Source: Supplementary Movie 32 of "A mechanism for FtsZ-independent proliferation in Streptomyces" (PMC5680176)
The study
Streptomyces venezuelae is a bacterium that forms branching filaments (hyphae). The authors deleted ftsZ, the gene for the central bacterial cell-division protein, and study what happens to the mutant when its filaments are damaged mechanically or with lysozyme.

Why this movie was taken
It is one of a set following individual small fragments of the ΔftsZ mutant. Mycelium from a glycerol stock was broken by repeated passage through a pipette tip, incubated in liquid medium for about one hour, and loaded into a CellASIC ONIX microfluidic chamber, which selects small fragments (typically 5-10 µm). Medium flows through at about 32 °C; the exact medium for this movie is not certain (probably TSB). No lysozyme treatment is mentioned for this set. Single panel, greyscale, apparently phase contrast, in which intact cells look dark; no fluorescent marker. 75 frames; the study's imaging interval was 5-15 min, but the value for this movie is unsure. No clock or scale bar is printed.

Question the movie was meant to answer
What becomes of individual ΔftsZ fragments after breakage, and if any of them grow, when and from where on the fragment?

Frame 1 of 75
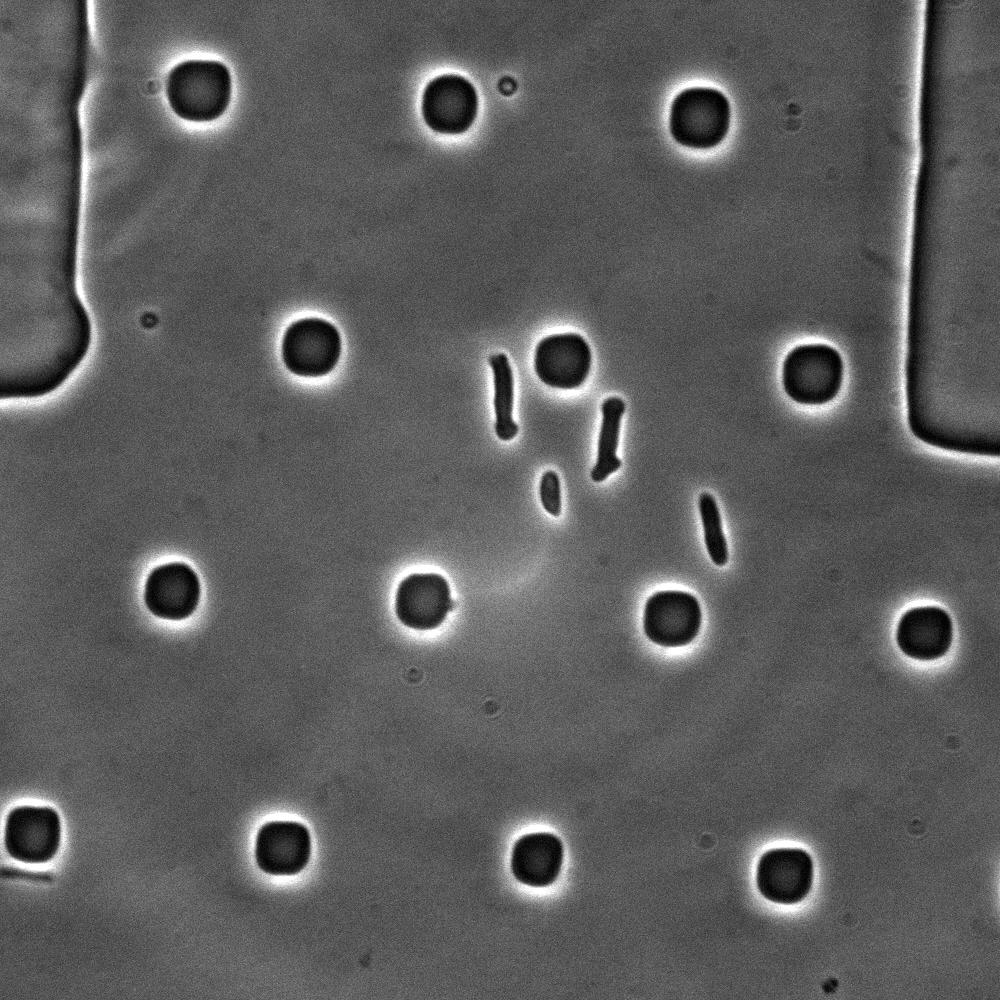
Streptomyces hyphae grow by inserting new wall at their tips, where DivIVA-based complexes direct synthesis, and they start branches by setting up new tips along the side wall. In the wild type, FtsZ builds occasional cross-walls that divide the hypha into compartments, so a break should empty only part of it. The ΔftsZ mutant lacks these FtsZ-dependent septa, so shearing could drain a long stretch of shared cytoplasm unless something else seals it, perhaps internal membranes or membrane resealing at the break. A survivor that has lost its original tip must also establish a new growth site. The movie tests whether fragments can do both.

About an hour or more after breakage, four short fragments lie among the chamber's support posts. Three are uniformly phase-dark, so they have kept dense cytoplasm and must be at least partly sealed. Two of these have swollen ends, and one also has an angular side projection near one end. These could be deformed broken ends, branch stubs or early outgrowth, which one frame cannot separate. The third is a smooth rod. The smallest fragment is paler inside, suggesting it has lost some cytoplasm. Density alone does not prove viability, and no growth can be judged yet.

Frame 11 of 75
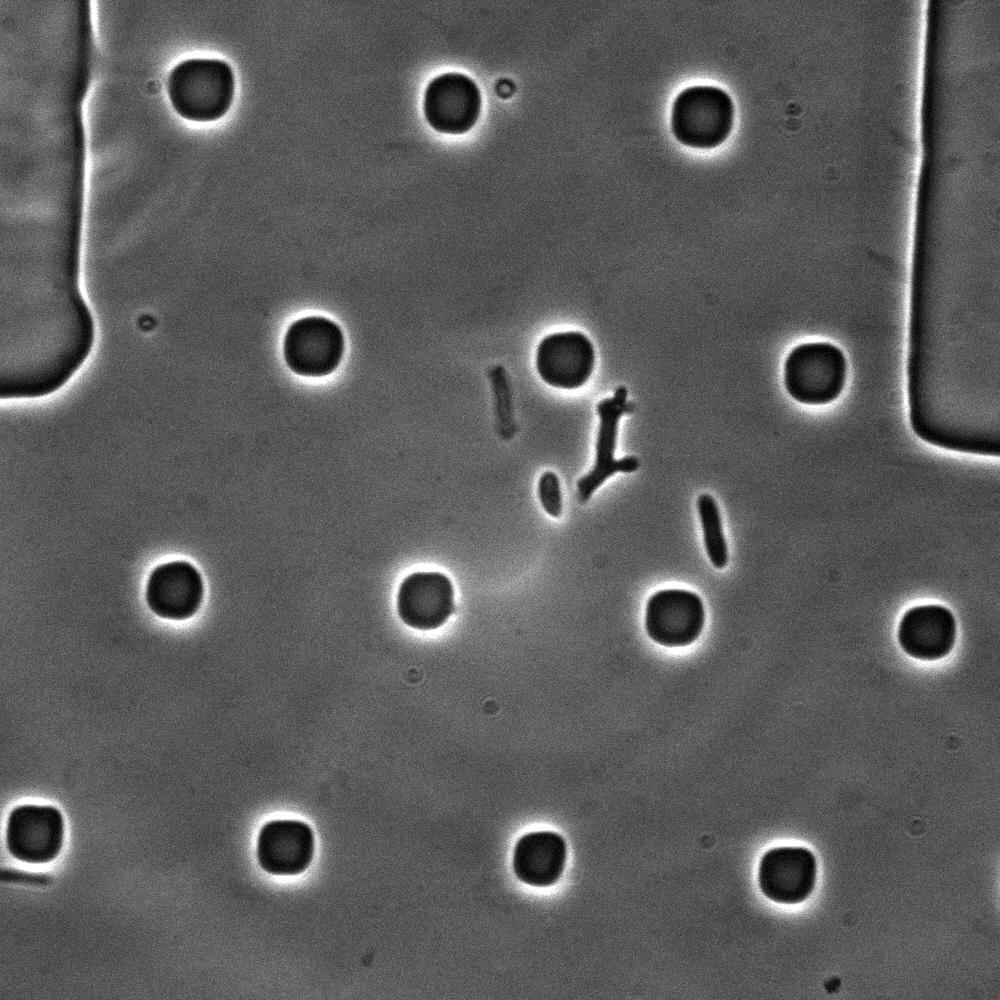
One fragment has restarted polar growth, while a neighbour has lysed. In the fragment with the angular side projection, the narrow end is already lengthening over the first five frames, so this tip may have been active before imaging began. The projection then extends into a short branch, so that feature was an early outgrowth or a site ready to become one. The swollen opposite end follows by frames 8–10, pushing out at least two small tips, while the narrow end turns and continues as a thinner hypha. The old middle stays about the same length, so new wall is being added at several tips clustered near both ends, probably each organised by DivIVA. This fragment must hold turgor and be effectively sealed without FtsZ, though phase contrast cannot show what seals it.

The other swollen-ended fragment lost its density abruptly between frames 2 and 3, shortened by roughly a seventh and stayed pale, consistent with a membrane or seal failure that released cytoplasm and turgor. Its earlier density therefore did not mean lasting survival. The smooth rod stays dense without clear growth, either dormant or slow to set up a tip; the smallest, paler fragment is unchanged.

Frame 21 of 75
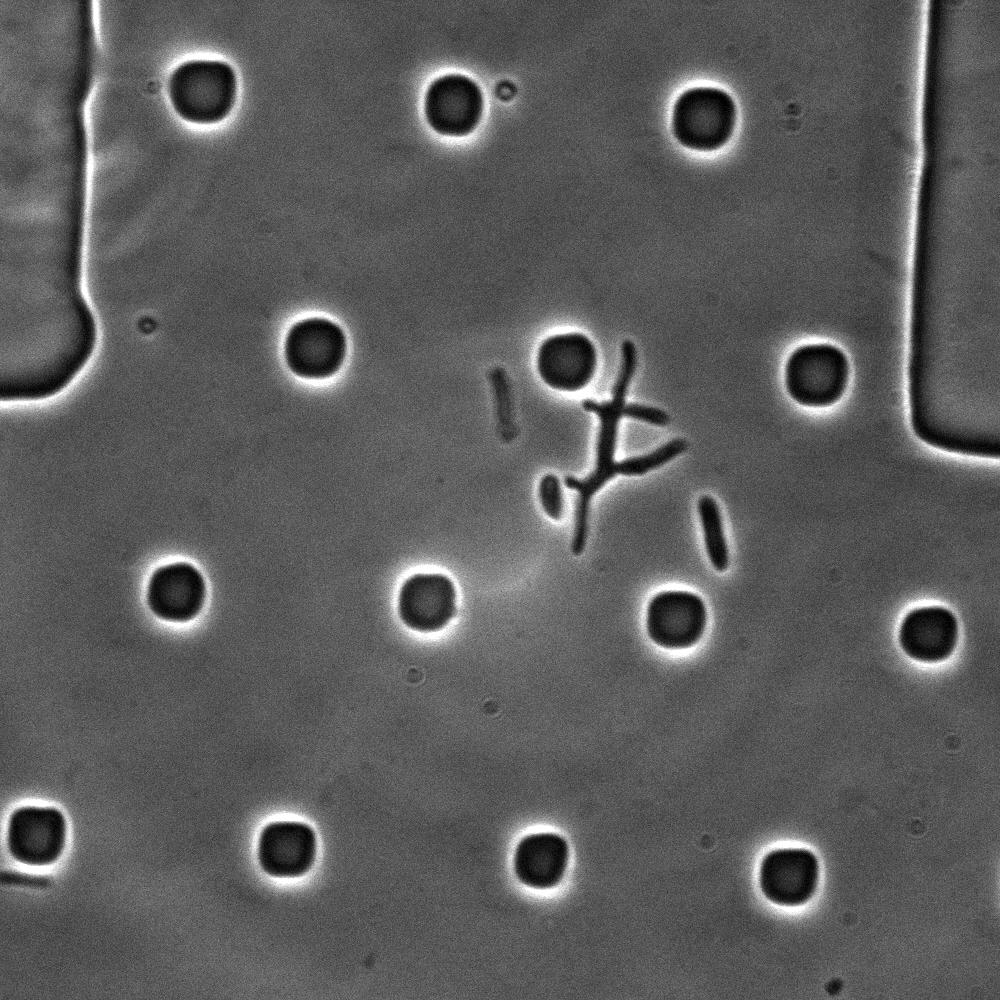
The surviving fragment has moved from setting up growth sites to sustained outgrowth, becoming a small branched mycelium. Four tips, two from each end, extend steadily by broadly similar amounts, each adding nearly the length of the old core or somewhat less. The distance between the branch points at the two ends barely changes, so new wall still goes in at tips rather than along the old wall. All the arms stay phase-dark, so synthesis of cytoplasm is keeping pace with extension and turgor is holding without FtsZ.

Two more short stubs appear around frames 16-18, one near each end and on the opposite side from the existing side branches. They lie behind the leading tips, so they look like new branch sites, perhaps seeded by DivIVA left behind by those tips or assembled afresh in the old wall. They lag well behind the other arms.

The smooth rod remains dense but has not grown, so retaining cytoplasm is not enough to restart growth. The two pale fragments show no recovery.

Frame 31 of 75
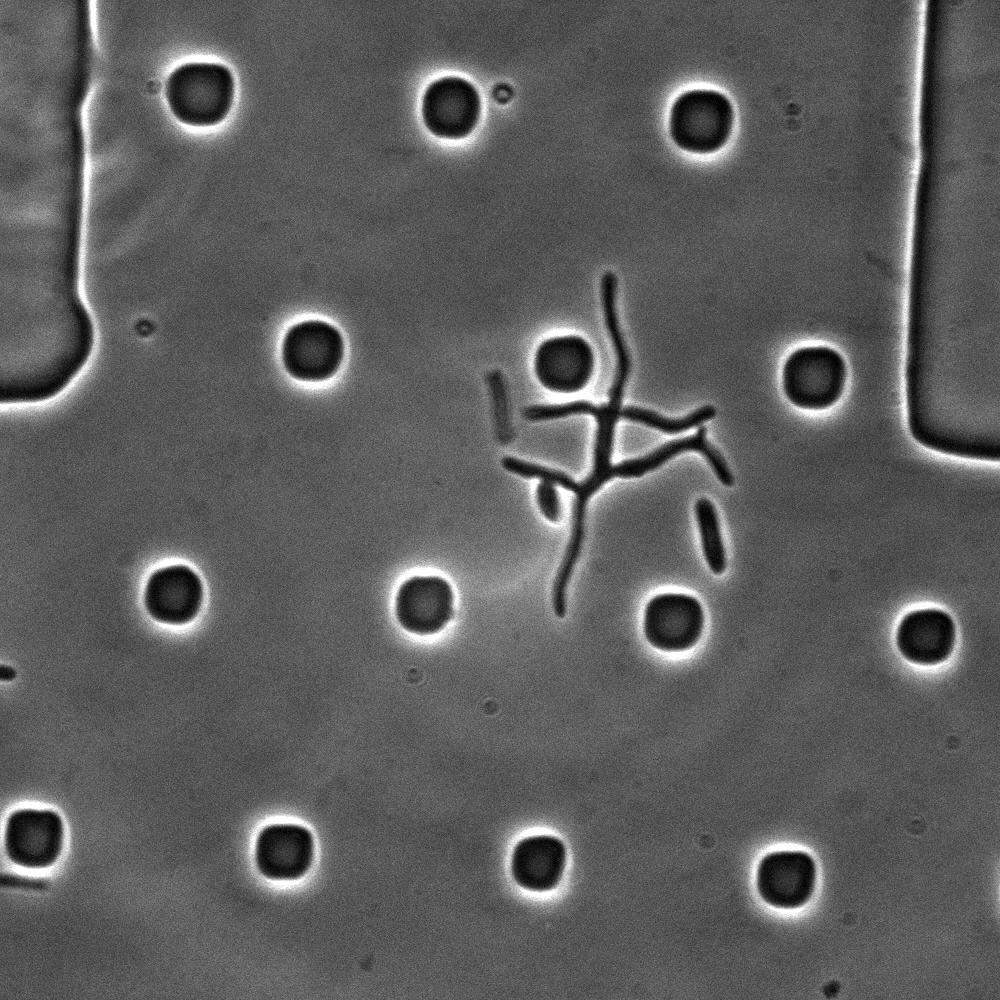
All six arms of the surviving fragment are now extending, and its total length has roughly doubled. The two late stubs, previously lagging, now grow about as fast as the leading arms, so each has become a fully working tip, probably once its DivIVA focus had recruited enough wall-synthesis machinery. The old core barely changes while every arm lengthens and stays dense, so biosynthesis and turgor can supply six tips without FtsZ.

The lower side arm turns sharply as its tip nears the neighbouring arm, which later curves away too. Contact or steric deflection could explain this, as could shifts of the growth zone within the tip. A small spur at the bend by frames 29–31 may be a new branch site. One former stub grows past the small pale fragment.

The smooth rod is still dense but not growing, and the pale fragments do not recover. A dark tip entering from outside the field at the end may belong to another growing hypha.

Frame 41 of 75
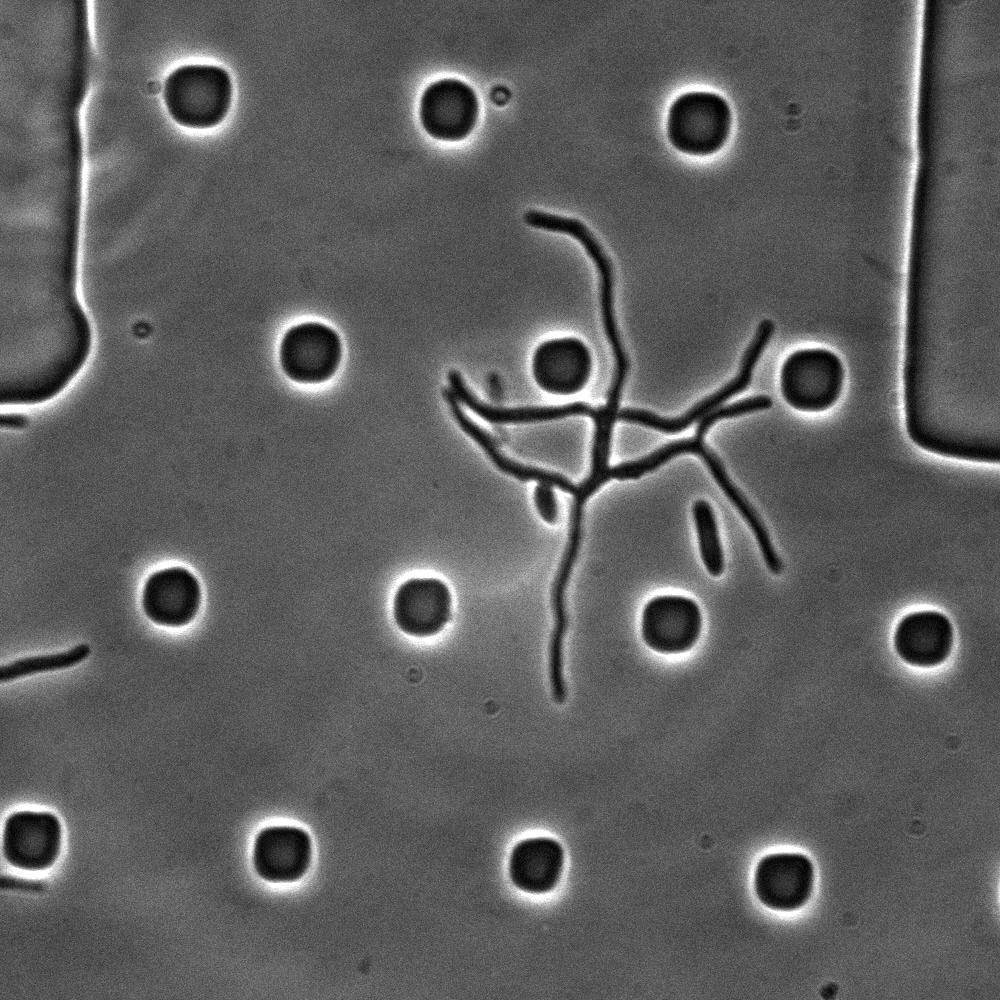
The surviving fragment is now compounding its growth mainly by speeding up its tips: total length nearly doubles again in ten frames, although only one tip has joined the original six. The two longest arms extend about 30–50% faster than over the previous ten frames. Longer hyphae probably supply each tip with more cytoplasm and wall precursors, and the tip complexes may still be enlarging.

The spur at the bend was indeed a new branch. It elongates beside the neighbouring arm, making a seventh active tip and showing that newly made hypha can branch too. In *S. coelicolor*, small DivIVA foci split from the tip complex, stay on the wall as the tip moves on and later start branches (PMC3297577), which would fit this site. The old core still does not lengthen, and every arm stays dense with no sign of lysis.

Several tips change direction. One kinks after crossing the pale lysed fragment, which has not recovered, and the spur bends away on meeting the adjacent arm. The longest arm, however, curves with no visible obstacle, so contact is not always needed; uneven wall insertion at the tip is a likely cause.

The entering tip is confirmed as a growing hypha, and another process appears at the field edge. The smooth rod remains dense and arrested.

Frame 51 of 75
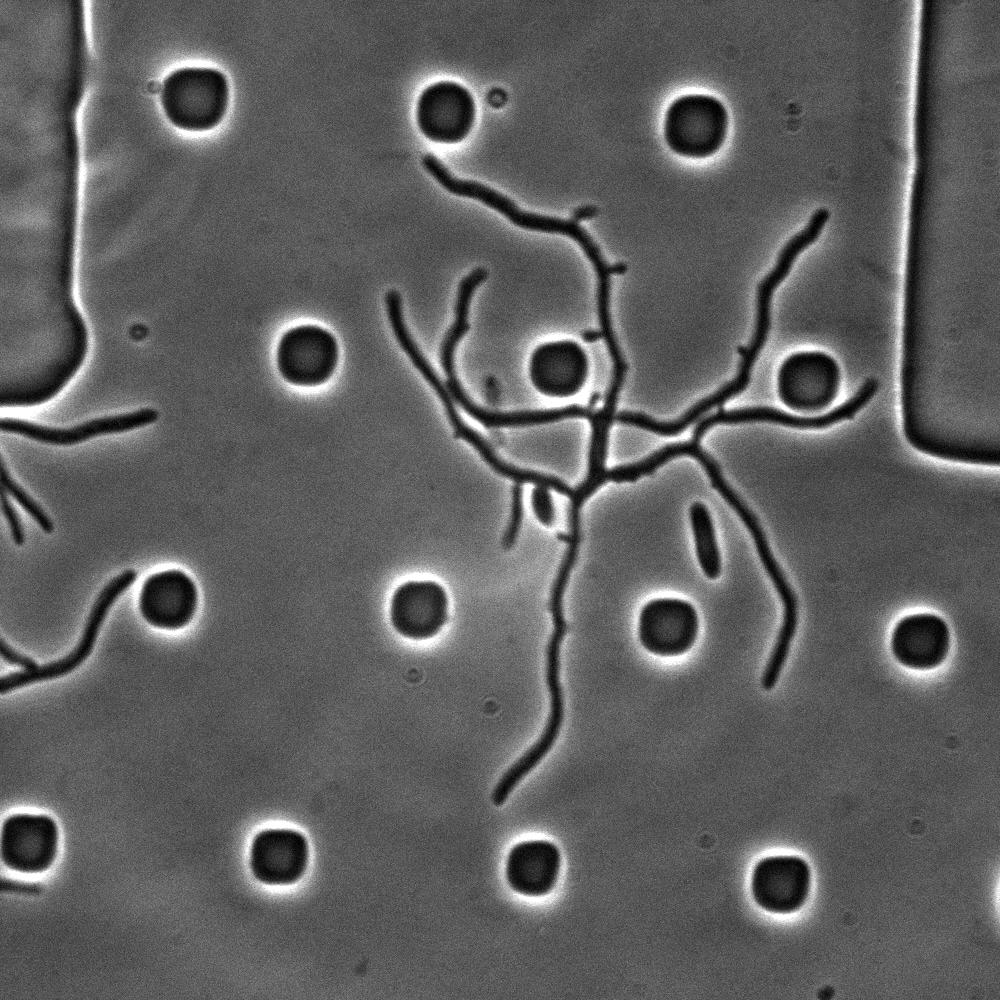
The surviving mycelium now adds many new tips along its arms while the existing tips are still speeding up. The first branch of this wave emerges around frames 43–44 from the arm that passes the small pale fragment, close beside that fragment, and it is the longest new branch by frame 51. From about frames 46–48, more stubs break out on the longest arm, and others follow close to the core and on other arms. One of those near the core appears at about frame 49, at the base of a side arm rather than from the old wall. The stubs arise well behind the leading tips, and several sit at bends. In other *Streptomyces* work, DivIVA left behind by growing tips seeds such branches, with a preference for the outer side of curves (PMC3297577), which is probably happening here.

Branching does not slow the older tips: the main arms measured extend faster than in the previous ten frames, and total length rises by about 70%, with the arms still dense and the core unchanged. One hypha follows the edge of a post and then curves beyond it, so contact can steer growth.

The smooth rod remains arrested, while neighbouring hyphae invade from outside the field.

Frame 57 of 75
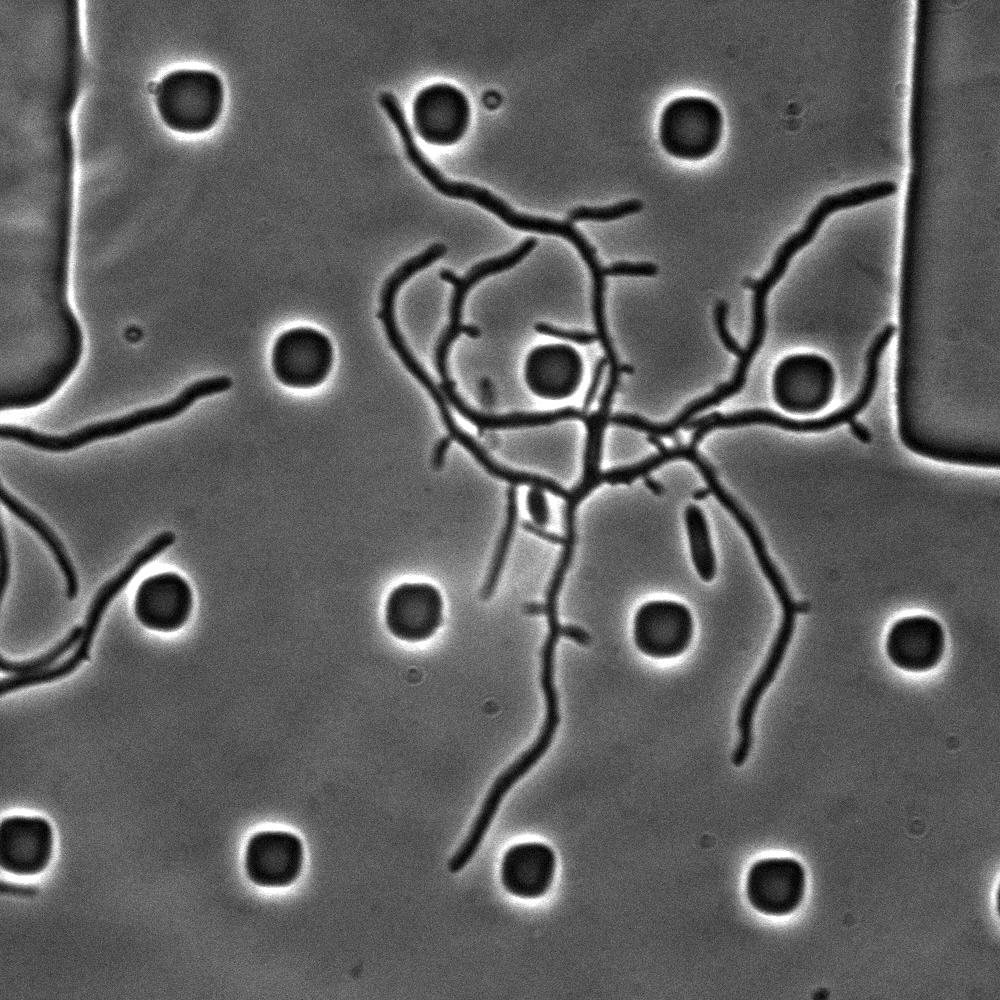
The surviving mycelium is turning its recent branch sites into working hyphae while still starting more, so its number of free tips roughly doubles. Stubs on the longest arm become clear branches, and new ones emerge on nearly every arm, including the outer sides of two bends, which fits DivIVA-seeded branching. The stub at the base of the side arm beside the core lengthens along the longest arm. It grows from wall made since breakage, so it is not evidence that the old core wall can start a tip, and the core itself does not lengthen.

The leading tips each advance by similar amounts and now hold an almost steady pace, having sped up until about this point, so further gains in total length come increasingly from added tips. Most young branches extend less. New tips probably need time to build up their wall-synthesis machinery. The arms stay dense, showing that turgor and cytoplasm supply hold without FtsZ. Two tips come right up to the chamber wall, and several small branches now cross or touch neighbouring hyphae, with no evidence of fusion.

The smooth rod is still arrested; the stub beside its end arises from the adjacent arm.

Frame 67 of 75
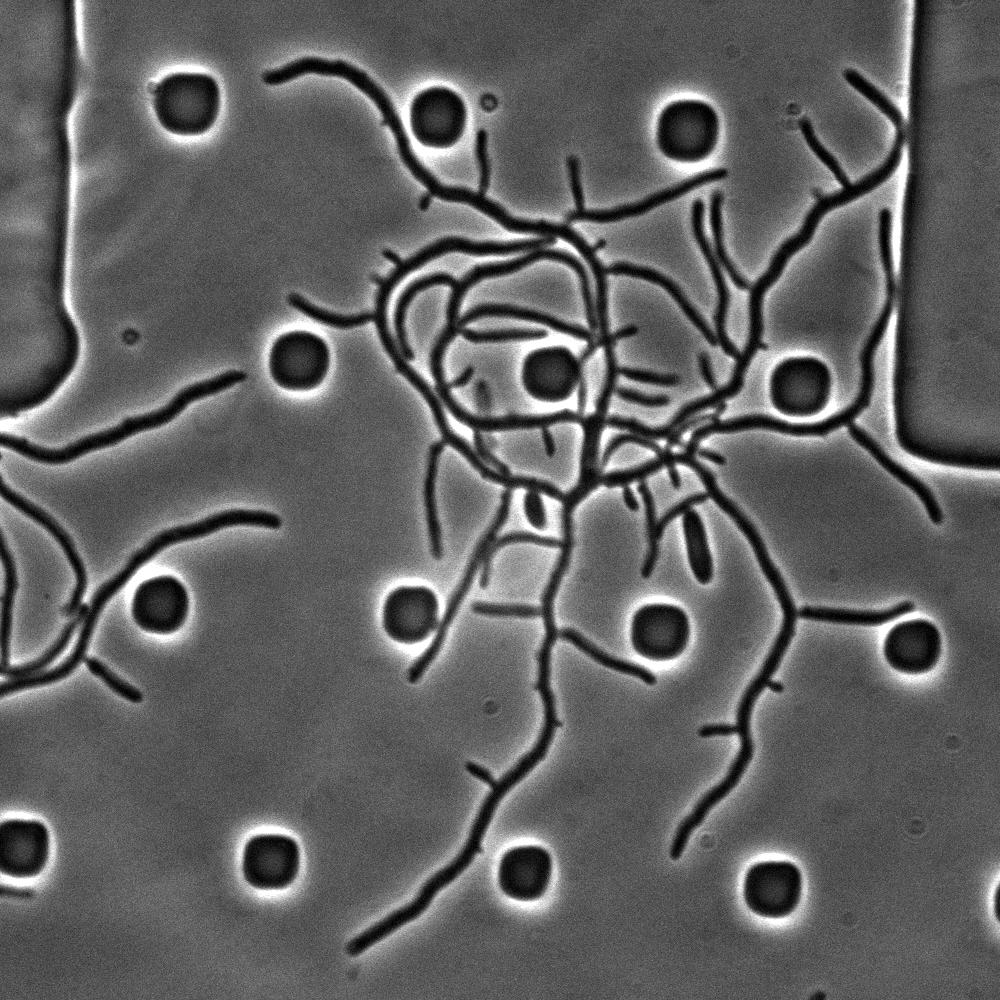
The surviving mycelium is now filling in its interior as well as spreading, because branches that lagged at frame 57 have become fully active tips. The stub on the outer bend of the arm beside the smooth rod becomes a long branch and adds nearly as much length as the leading tips, whose pace stays about level. This supports the idea that a young tip needs time to build its wall-synthesis machinery. Fresh stubs follow behind older tips on most arms, and the dense arms show no sign of lysis.

Obstacles redirect most tips without stopping them. The tip that meets the chamber wall around frame 59 turns along it, then grows away by frames 64–67. Other tips turn to run alongside hyphae they meet, with no evidence of fusion. One interior branch is different: its tip butts against a neighbouring arm around frame 66, and its shaft starts to bow by frame 67.

Two neighbouring hyphae stop extending from about frames 58–59. Both are drawn backward at about frame 62, one by more than its own width, and slide forward again by frames 64–66, staying dense. They move together, so the cause probably lies in the shared mycelium outside the field, such as a brief turgor loss or mechanical shift. A faint smear just ahead of one tip around frame 62 might be leaked material, but is too weak to settle it. A third hypha close by keeps extending and branching, so a general nutrient shortage is unlikely. The smooth rod is still arrested, even as branches grow around it.

